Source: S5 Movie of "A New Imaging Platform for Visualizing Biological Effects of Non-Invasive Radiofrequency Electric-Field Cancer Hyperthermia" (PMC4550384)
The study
The authors fit a 13.56 MHz radiofrequency (RF) generator to a confocal intravital microscope, heat tumours in living, anaesthetised mice, and image tumour vessels and injected fluorescent tracers.

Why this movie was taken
It examines the period after RF heating. A nude mouse with a surgically exposed 4T1 mammary tumour received FITC-dextran (about 70 kDa, green, to label the vasculature) and 30 min of RF. Albumin-Alexa Fluor 647 (about 66 kDa, blue) was then injected behind the eye, and the tumour was imaged with RF off. Red is tdTomato, expressed by the tumour cells. Single panel, three channels merged; no untreated control is shown in it. The caption gives a time period of 30 min (the main text says 25 min); 202 frames, so roughly 9 s apart if evenly spaced over 30 min. No clock or scale bar is visible in the frames supplied; the objective is not stated.

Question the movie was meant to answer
After RF has been turned off, where is the newly injected albumin relative to the vessels and tumour, and does the distribution or brightness of either tracer change with time?

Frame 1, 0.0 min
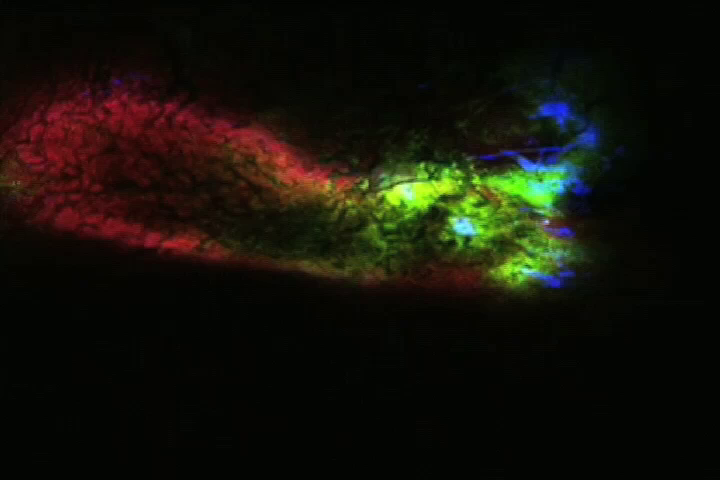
The system is a living 4T1 mammary tumour and the blood supply that feeds it. Tumour cells express tdTomato, while the two tracers report where plasma goes. Dextran (about 70 kDa) and albumin (about 66 kDa) are large enough that healthy continuous endothelium mostly retains them over minutes. Tumour vessels are typically leaky, irregular and unevenly perfused, and poor lymphatic drainage lets escaped macromolecules linger. Dextran circulated through the 30 min of RF and so carries a longer history; albumin, injected afterwards, tests which vessels still deliver plasma and whether their walls hold it.

At this point the two histories already differ. Dextran fills broad, diffuse patches next to the tdTomato-rich tissue, with few sharp vessel outlines, so much of it has probably leaked into the interstitium. Albumin has already arrived, mainly at the tumour end away from the tdTomato-rich mass, where thin, branching tracks suggest perfused vessels; blunter patches could be leakage, pooled blood or out-of-focus vessels. It overlaps dextran in a few spots only. The tdTomato-rich mass shows little of either tracer, and its dark mesh may be unfilled vessels or stroma, suggesting poor delivery there. With no untreated control, none of this leakage can be assigned to RF.

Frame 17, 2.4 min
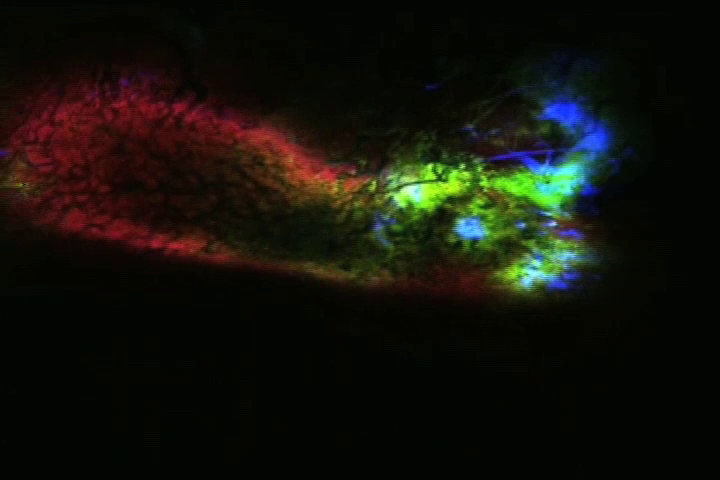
Fresh albumin keeps reaching the perfused end of the tumour and is now probably crossing vessel walls there. The albumin patches at that end widen and join with softening edges, while the thin tracks beside them stay narrow. That contrast suggests some segments retain plasma protein while others leak, although blood filling slightly out-of-focus vessels would look similar.

Albumin also gathers progressively within the lower dextran-rich patch, and from about 1.2 min it appears at a separate spot near the border with the tdTomato-rich tissue. A separate spot is easier to explain by a slowly fed vessel filling or leaking locally than by diffusion from the distant patches.

Dextran's territory barely changes, as expected if it had mostly leaked earlier and clears slowly. The growing overlap suggests both tracers escape into some of the same regions. Most of the tdTomato-rich mass remains albumin-poor, consistent with weak delivery.

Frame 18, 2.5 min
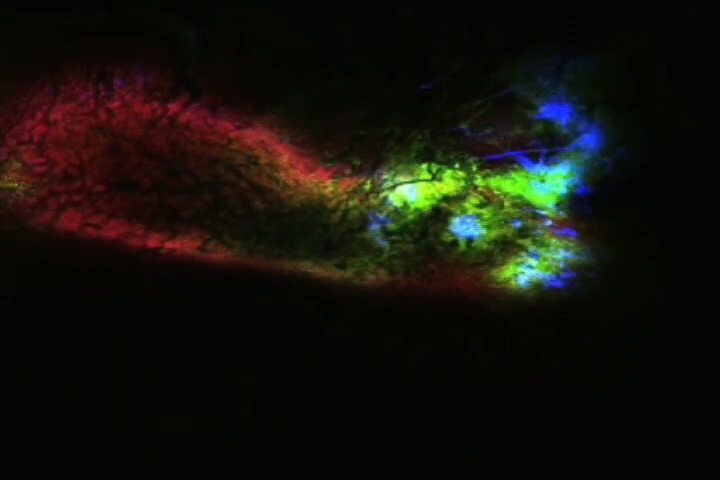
The tracers do not visibly redistribute over these roughly 9 s. The whole perfused end of the tumour shifts slightly as a unit: albumin-filled tracks, albumin patches and dextran-rich tissue keep their relative positions, so this is tissue movement, probably breathing or drift in the living mouse, rather than plasma or protein flowing. Albumin stays in the same branching tracks and patches, and most of the tdTomato-rich mass remains albumin-poor.

The stillness fits slow escape: a protein of this size would probably diffuse only a few tens of micrometres at most through tumour interstitium in this time, so leakage has to be judged over minutes.

One correction: the upper albumin patches look slightly tighter now that motion blur has eased, so the softened edges noted at 2.4 min were probably partly movement or focus and are weaker evidence for leakage than I suggested.

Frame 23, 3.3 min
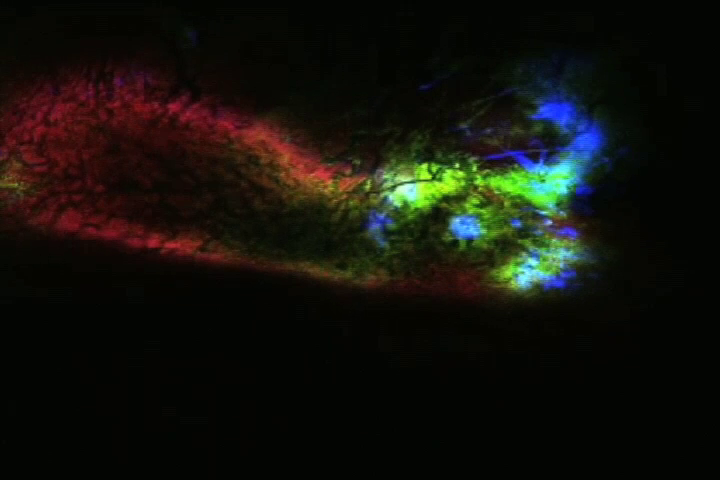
The imaging plane probably slips slightly deeper into the living tumour, and only part of albumin's apparent gain is likely to be leakage. Albumin strengthens in the curved outer patch and its overlap with dextran grows, but dextran brightens there too, while dextran fades in and around the rounded central patch and the interior of the tdTomato-rich mass dims. Trapped dextran would not gain in one place and fade in another within 50 s, so a small change in depth explains this pattern better.

Albumin at the border of the tdTomato-rich tissue is a better sign of entry. The separate spot noted at 2.4 min keeps brightening although little dextran accompanies it, as expected of a slowly fed vessel filling or leaking. The lower patch also gains albumin with no dextran change. The straight and forked tracks stay narrow, so these segments still show no obvious leakage.

A fine branching structure crossing the dextran-rich tissue stays dark in both tracers. It could be a vessel closed to plasma flow, or an overlying one whose blood absorbs light; its shape alone cannot decide. Most of the tdTomato-rich mass remains albumin-poor.

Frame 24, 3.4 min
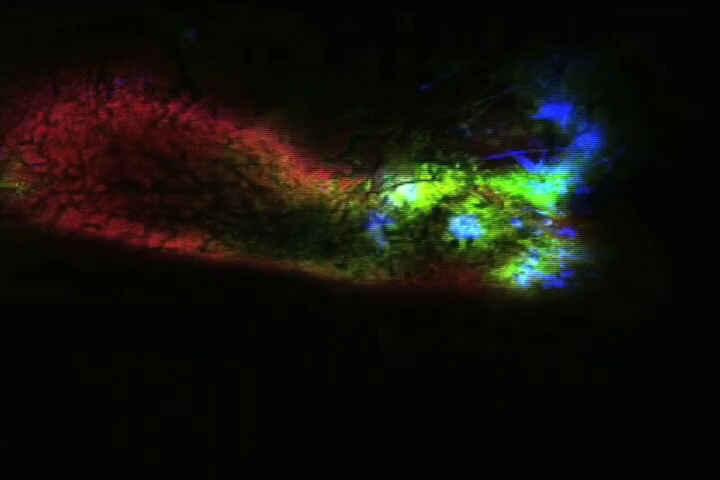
Neither tracer visibly travels to new tissue in these roughly 9 s. Instead, the living tumour probably shifts slightly in depth, with breathing or a relaxing tissue surface as likely causes. The tdTomato-rich mass brightens and its dark mesh becomes clearer, while the albumin haze around the outer patches recedes and fine line-to-line striping appears across the perfused end. Tumour cells cannot make and mature enough new tdTomato to brighten in seconds, and albumin would not leave the interstitium this fast, so opposite changes appearing together point to movement or a change in focus.

Underneath, delivery looks the same: albumin keeps to the forked tracks, the rounded central patch, the outer patches and the border deposit, and the fine branching structure in the dextran-rich tissue stays dark in both tracers. A faint albumin spot also comes into view nearer the tdTomato-rich tissue; because the plane is moving, it could have begun to fill earlier.

The albumin–dextran overlap beside the curved outer patch weakens again, as expected if most of its gain at 3.3 min came from depth.

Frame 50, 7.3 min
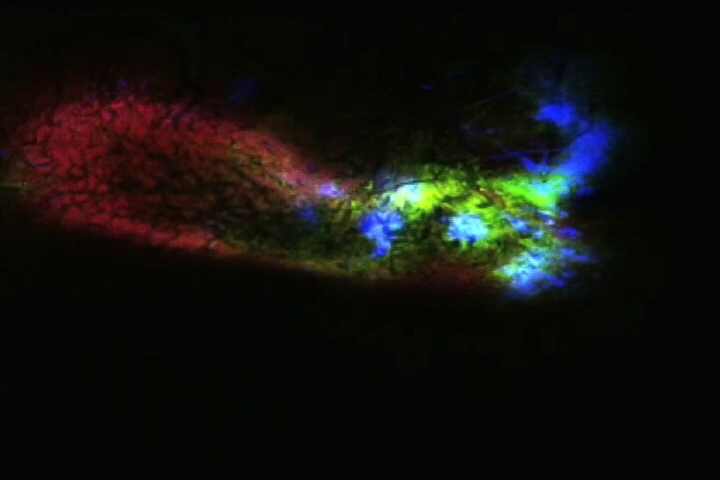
Albumin is now escaping or pooling at more sites, including the border of the tdTomato-rich tissue. The border patch noted at 2.4 min grows steadily into a large, lobed deposit. The second focus, closer to the tdTomato-rich tissue, is plain by about 4.0 min and keeps strengthening, and a third appears beside it from about 5.7 min. Separate foci brightening in turn suggest several slowly fed, leaky vessels rather than one front spreading from the perfused end.

Meanwhile the imaging plane probably creeps toward the top of the tumour: the far tip of the tdTomato outline draws in although the tissue beneath hardly slides. Creeping depth could help to reveal shallow albumin, but it is a poor explanation for foci that start one after another and then grow steadily.

The outer and lower patches also broaden and gain albumin, strengthening the case for leakage. The large border deposit contains only about half the dextran signal of the rounded central patch. Perfusion or permeability there may have changed recently, but dextran lying at another depth, different plasma levels or detection could also explain it.

The thin tracks dim by about 5.4 min, probably a depth change rather than lost flow. The interior of the tdTomato-rich mass stays albumin-poor.

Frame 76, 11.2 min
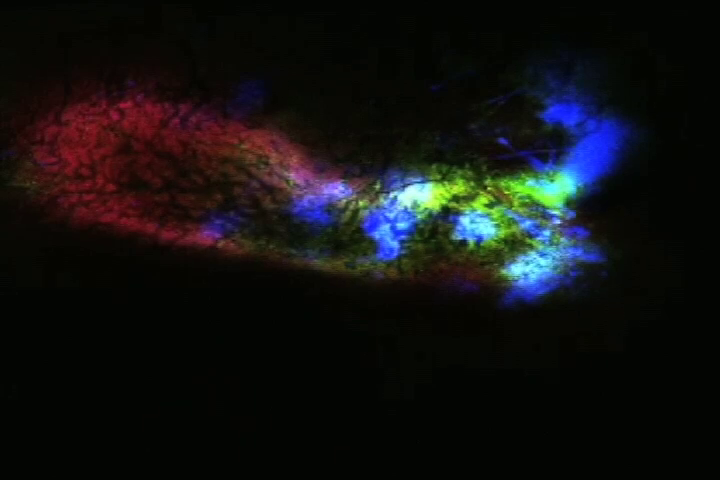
Albumin now reaches into the tdTomato-rich mass itself, although delivery there is still patchy. A new focus emerges near its lower margin from about 7.5 min and strengthens steadily, while the smaller border foci enlarge and nearly join. The new focus starts well apart from these deposits, so another slowly supplied, leaky vessel is more likely than albumin diffusing inward from the perfused end. Most of the tumour mass remains albumin-poor.

At the perfused end, the curved outer patch thickens gradually and overlaps more with dextran where they meet, consistent with albumin spreading into tissue that dextran already occupies. Nearby thin tracks stay narrow, so wall leakiness probably differs between neighbouring segments. The rounded central patch widens only slowly, by roughly 15%. Entry there may be slowing or the tissue may confine it, but its signal is largely saturated, so further filling inside it would not show.

Dextran stays largely in place while the tissue slides slowly sideways as a unit and the tdTomato outline keeps drawing in slightly at its tip, probably because the plane still creeps toward the tumour's top. Continued albumin gain shows persistent accumulation after RF, but not that RF caused it.

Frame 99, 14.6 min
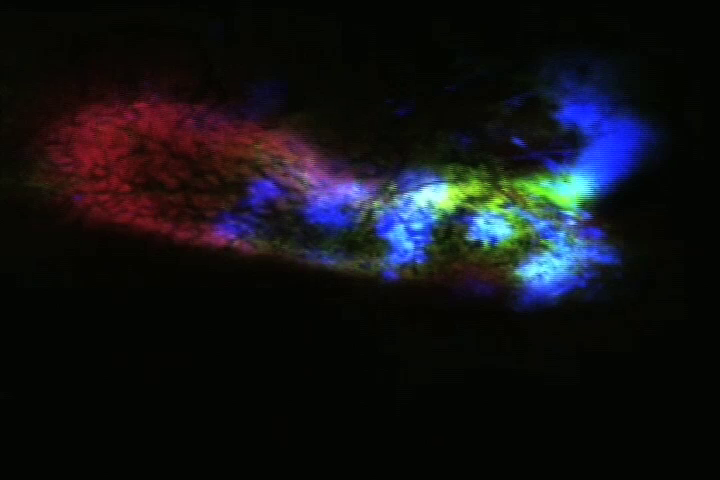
Albumin delivery is extending further into the tdTomato-rich tissue, again through a separate site. A new focus appears faintly by about 11.6 min, between the lower-margin focus and the border foci, then strengthens steadily into a compact, lobed patch. Its late, local start again favours a slowly supplied vessel leaking or pooling plasma over a diffusion front. The lower-margin focus and the border foci also gain albumin, so the albumin-rich area around and within the tumour margin roughly doubles over the interval. The far interior of the tumour mass still receives little.

At the perfused end, the older patches change less: the rounded central patch widens by roughly another 15%, and the curved outer patch spreads outward by about a quarter, with little change in its overlap with dextran. Entry there may be slowing as interstitial albumin builds up, though detector saturation could hide further gain. Dextran does not follow albumin into the new focus.

The tissue drifts sideways as a unit without visible contraction, and the final striping and fainter thin tracks probably reflect motion, not lost flow.

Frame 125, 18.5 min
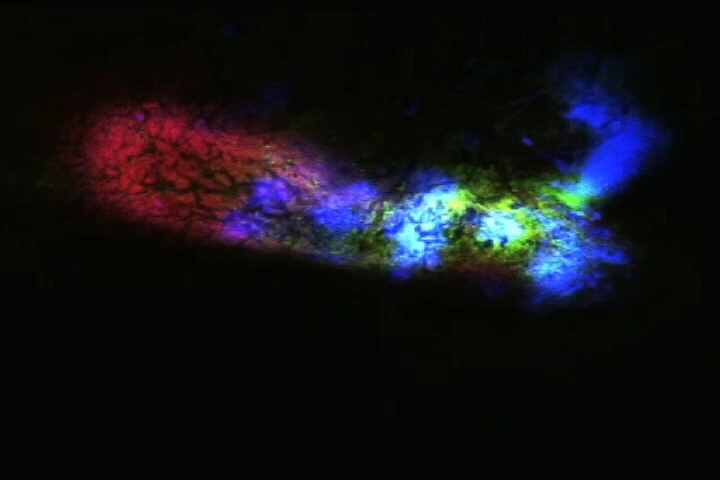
The tumour tissue probably moves to a different depth or tilt, revealing more of where albumin and dextran already lie. Between about 16.3 and 16.6 min, dextran signal drops beside the curved outer patch and in the lower patch, yet rises in the rounded central patch and large border deposit, while the tdTomato mesh sharpens. Opposite changes this abrupt cannot be clearance and fresh leakage of large tracers. The outline of the tdTomato-rich mass narrows at the same moment, as expected if the plane now cuts nearer the top of the tumour. The new pattern then holds nearly steady.

At this plane, both tracers share the large border deposit, around dark gaps and branches. That fits interstitial tracer excluded by cells or unfilled vessels. Dextran was therefore probably present there at another depth, so its weakness at 7.3 min is poor evidence for recently changed perfusion or permeability.

Within the stable stretch, the late focus and the lower-margin focus in the tdTomato-rich tissue broaden and nearly join; with the border foci, their albumin-rich area grows by about a fifth in two minutes, consistent with continued slow albumin entry. The far interior still receives little, apart from a tiny spot near its upper edge.

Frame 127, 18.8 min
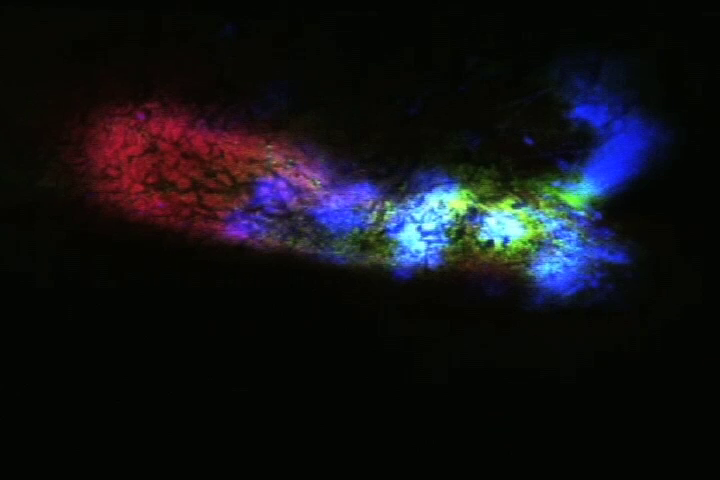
Neither tracer visibly redistributes over these roughly 18 s. Albumin and dextran still share the large border deposit and the rounded central patch, while albumin alone dominates the curved outer patch and the foci in the tdTomato-rich tissue. Slight changes in sharpness and fainter small albumin spots near the outer patch are probably residual tissue motion or focus, since both tracers otherwise keep their places.

The dark gaps and branches inside the shared deposits also hold their shape and position. That favours fixed structures that exclude tracer, such as cell clusters or unfilled vessels, over passing groups of blood cells, though it cannot separate those two options. The lack of any rapid washout fits tracer held in the interstitium or in nearly stagnant vessels, as expected where tumour drainage is poor. The interval is too short to tell whether slow albumin entry continues, and the far interior of the tumour mass remains poorly supplied.

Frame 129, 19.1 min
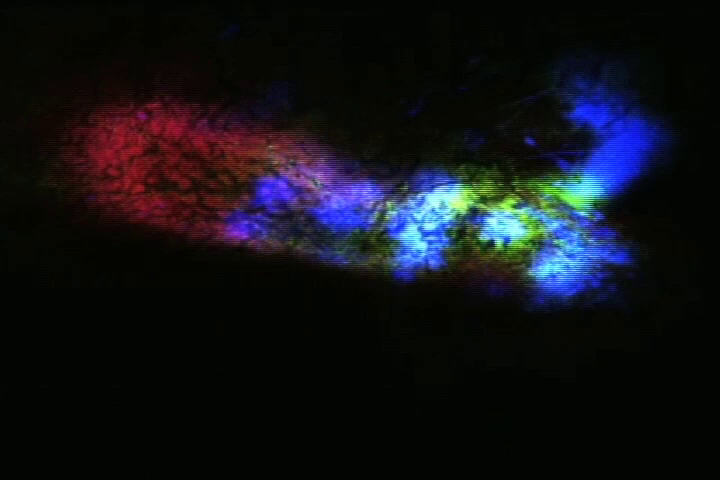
The tumour tissue shifts again, probably with breathing or a small change in depth, and neither tracer visibly moves into new territory over these roughly 18 s. The tissue first smears sideways. As it settles, fine straight albumin tracks reappear beside the curved outer patch, and the dextran–albumin overlap at that patch's base looks broader, while the deposits keep their places. Large tracers are unlikely to spread through interstitium this fast, so a slightly different plane is the better explanation. It also fits the loss of dextran beside this patch near 16 min being a depth effect, not clearance.

The returning tracks support the view that their earlier fading was not lost flow. They still have no clear halo of albumin, so if they are vessels, these segments probably retain protein better than their neighbours. Their straightness also leaves room for albumin along stromal fibres, and a still view cannot show flow. The far interior of the tdTomato-rich mass remains albumin-poor.

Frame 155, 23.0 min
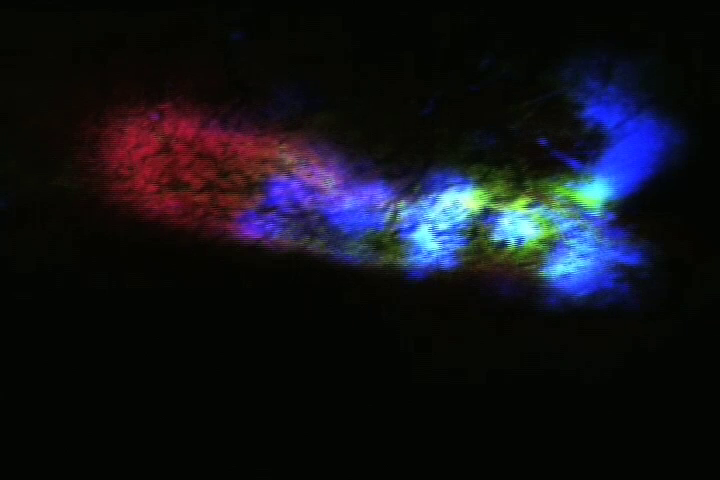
Albumin is still entering tissue, most clearly around the border of the tdTomato-rich mass. The late, lower-margin and border foci continue to gain signal and join further, and their albumin-rich area grows by about a fifth between 19.1 and 23.0 min. This is faster than the curved outer patch, which expands by under a tenth. Slow leakage or filling from poorly supplied vessels remains the likeliest source, although slow creep of the plane toward the tumour's top could reveal some shallow albumin too.

Where the outer patch meets the dextran-rich tissue, albumin strengthens a little more and the overlap looks more compact, while dextran stays about level. Albumin may be spreading into interstitium that already holds dextran, but signal there is mostly saturated and small changes in depth alter this overlap, so the gain is weak evidence.

Beside it, a small isolated albumin spot becomes linked to the patch base by a short, straight track, nearly continuous by 21.6 min. A sluggish vessel segment filling with plasma is one explanation; albumin seeping along a fibre, or a tilt bringing an existing track into focus, are others.

The far interior remains poorly supplied, and neither tracer shows clear washout. The last frame's motion blur exaggerates the merging of the foci.

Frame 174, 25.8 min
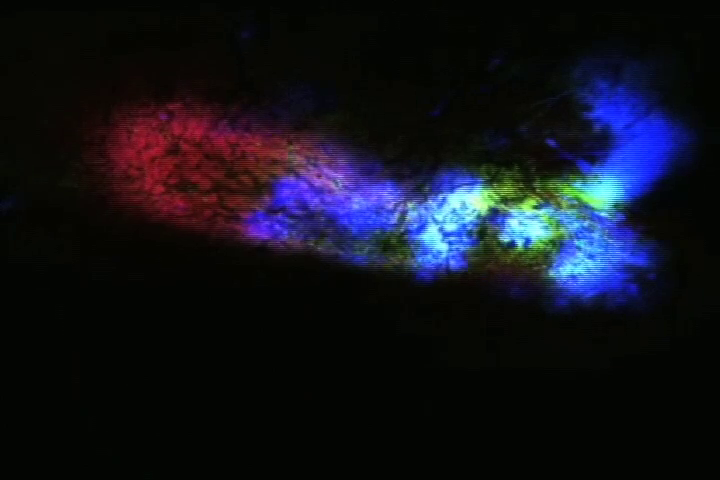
The tumour now mostly holds the albumin it has already received, with little new spread over nearly three minutes. At the base of the curved outer patch, albumin–dextran overlap stays strong but gains little after 23.4 min, so entry there may be slowing, although signal saturation could hide further gain. The rounded central patch also keeps its size, and its dark notches stay unfilled, as expected if cells or closed vessels exclude both tracers. A thin dark line across the outer patch persists too, which could be an unfilled vessel or an overlying fibre.

The short track beside that patch thins in its middle between 23.4 and 25.4 min. This weakens my 23.0 min idea of a segment steadily filling with plasma and makes a small tilt or focus change more likely.

In the tdTomato-rich tissue, the albumin foci remain nearly joined, with at most slight gain. The far interior is still poorly supplied. Neither tracer washes out, consistent with poor drainage, and the final shift and striping probably reflect tissue motion.

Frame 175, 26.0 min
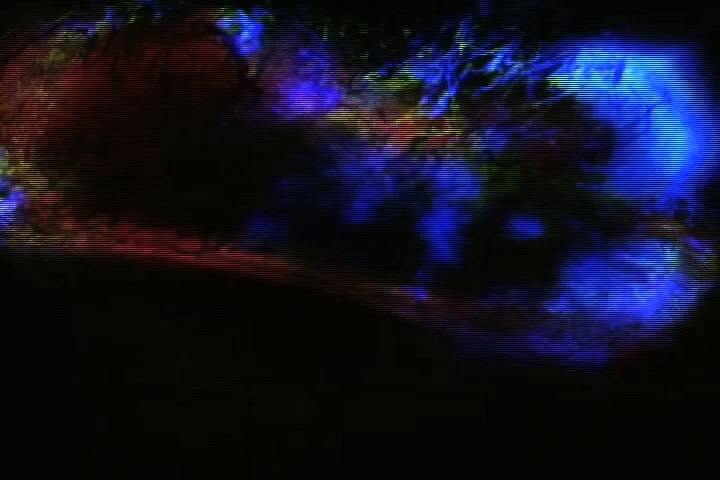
The imaging plane has probably moved deeper into the same tumour, so this interval reveals anatomy rather than tracer movement. Deliberate refocusing is a likely cause, as adjusting focus in real time is described for related RF microscopy (PMC4927593). Within seconds, tdTomato goes from a filled mass to a wider, rim-like outline with a dark core, as expected if a dome is now cut across its flanks. The rounded central patch and border deposit keep their places but lose nearly all visible dextran, while albumin remains. Clearance cannot be that fast; far-red albumin fluorescence also passes through tissue better than dextran or tdTomato fluorescence, so the dark core need not lack cells or tracer. Alternate image lines come from different depths here, so brightness is only roughly comparable.

At this plane, albumin marks fine, branching strands along the upper margin, probably peripheral vessels or fibres soaked in tracer, and dextran joins it in the curved outer patch, around dark branches. Albumin also stands out at the outer edge of the opposite, tdTomato-rich end, a region that slow sideways drift has only recently brought into view. Albumin therefore reaches the tumour's edge on both sides, but this does not show that the interior is supplied.

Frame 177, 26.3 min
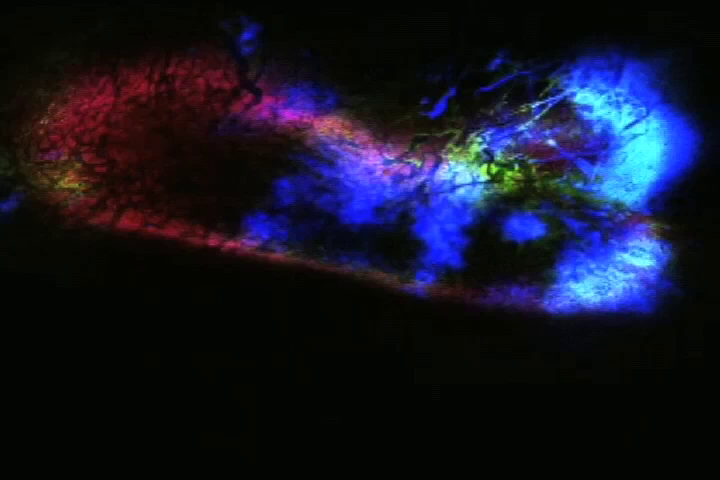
The imaging plane has probably moved back up toward the top of the tumour, so tissue at another depth comes into view rather than tracer moving. At 26.1 min, lines from two depths are still mixed; by 26.3 min the cut outline is smaller, tdTomato fills more of the mass around a reduced dark core, and its dark mesh is sharp again. Dextran also returns within seconds beside the border deposit and in the lower patch, faster than blood could resupply these areas, which supports my view that its loss at 26.0 min was not clearance.

Across much of the tdTomato-rich mass, the mesh now matches that seen at about 2.4 to 3.3 min, so nearly the same plane can be compared. Bright albumin now occupies the lower-margin and border foci where almost none lay then, so their filling was real and not just produced by drifting depth. Most of the interior still shows little albumin.

In the curved outer patch, dextran and albumin now overlap strongly around fine dark lines and points, probably vessels or fibres and small cells that exclude both tracers. Albumin alone extends beyond this overlap, perhaps because its far-red signal still reports deeper tissue.

At the upper tumour margin, a dark branch leads to an albumin-filled patch. It could be a vessel closed to fresh plasma or one whose blood absorbs light.

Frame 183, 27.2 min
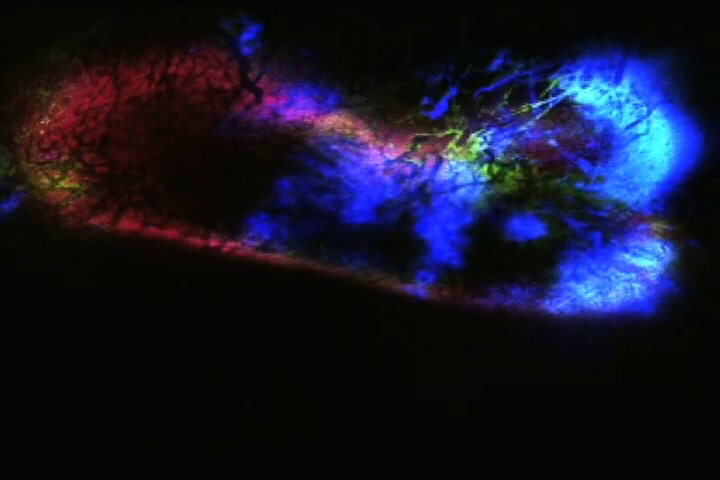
The tumour probably settles slightly deeper relative to the focal plane, and neither tracer visibly enters new tissue. From about 26.6 min, dextran signal weakens in the lower half of the curved outer patch while albumin stays, so their overlap there shrinks toward the patch's upper and outer parts. The dark core of the tdTomato-rich mass widens a little over the same period. Clearance of trapped dextran would not be expected to follow tissue position this closely. Far-red albumin fluorescence survives extra depth better, which could explain why albumin persists. Small changes in depth therefore alter this overlap readily, which supports caution about the overlap changes at 23.0 min.

The dark branch across that patch returns unchanged after brief tissue motion near 27.0 min, which favours a fixed vessel or fibre over passing blood cells. The albumin deposits keep their outlines, consistent with retained tracer, and most of the tdTomato-rich interior remains albumin-poor at this plane.

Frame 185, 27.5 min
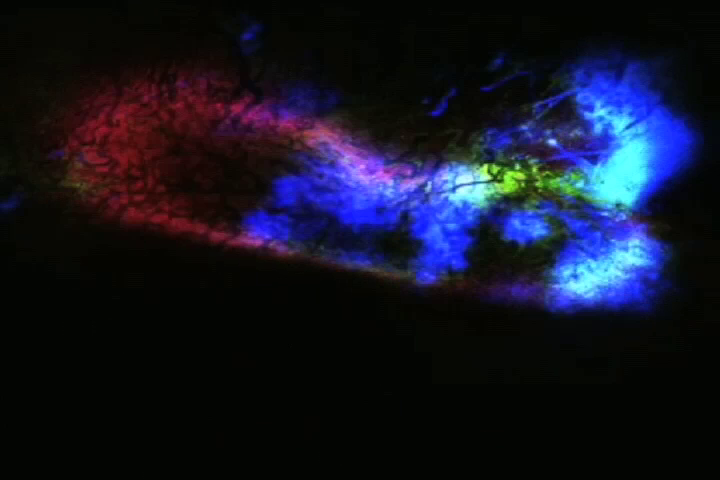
The plane has probably moved back nearer the tumour's top, and neither tracer has moved into new tissue. At 27.3 min, lines from two depths are mixed, one of them showing a still wider outline; by 27.5 min tdTomato fills more of a smaller outline with a narrower dark core, while the albumin strands and patch at the upper margin fade, as expected if those flanks now lie below the plane.

In the curved outer patch, strong dextran–albumin overlap leaves the upper, outer part and reappears at the base, and the neighbouring dextran-rich wedge brightens. Trapped dextran could not relocate or be resupplied this quickly, so its return supports my 27.2 min reading that the loss was a depth effect.

The fine structure between this patch and the border deposit now closely resembles that at 2.4 to 3.3 min. Yet the body of the outer patch carries about twice its earlier dextran signal, and albumin reaches much farther outward. The albumin spread is probably real. Dextran may also have leaked there since, though a tilted plane cutting deeper at this end could account for its gain.

The dark branch across the patch persists, again favouring a fixed vessel or fibre. Most of the tdTomato-rich interior remains albumin-poor.

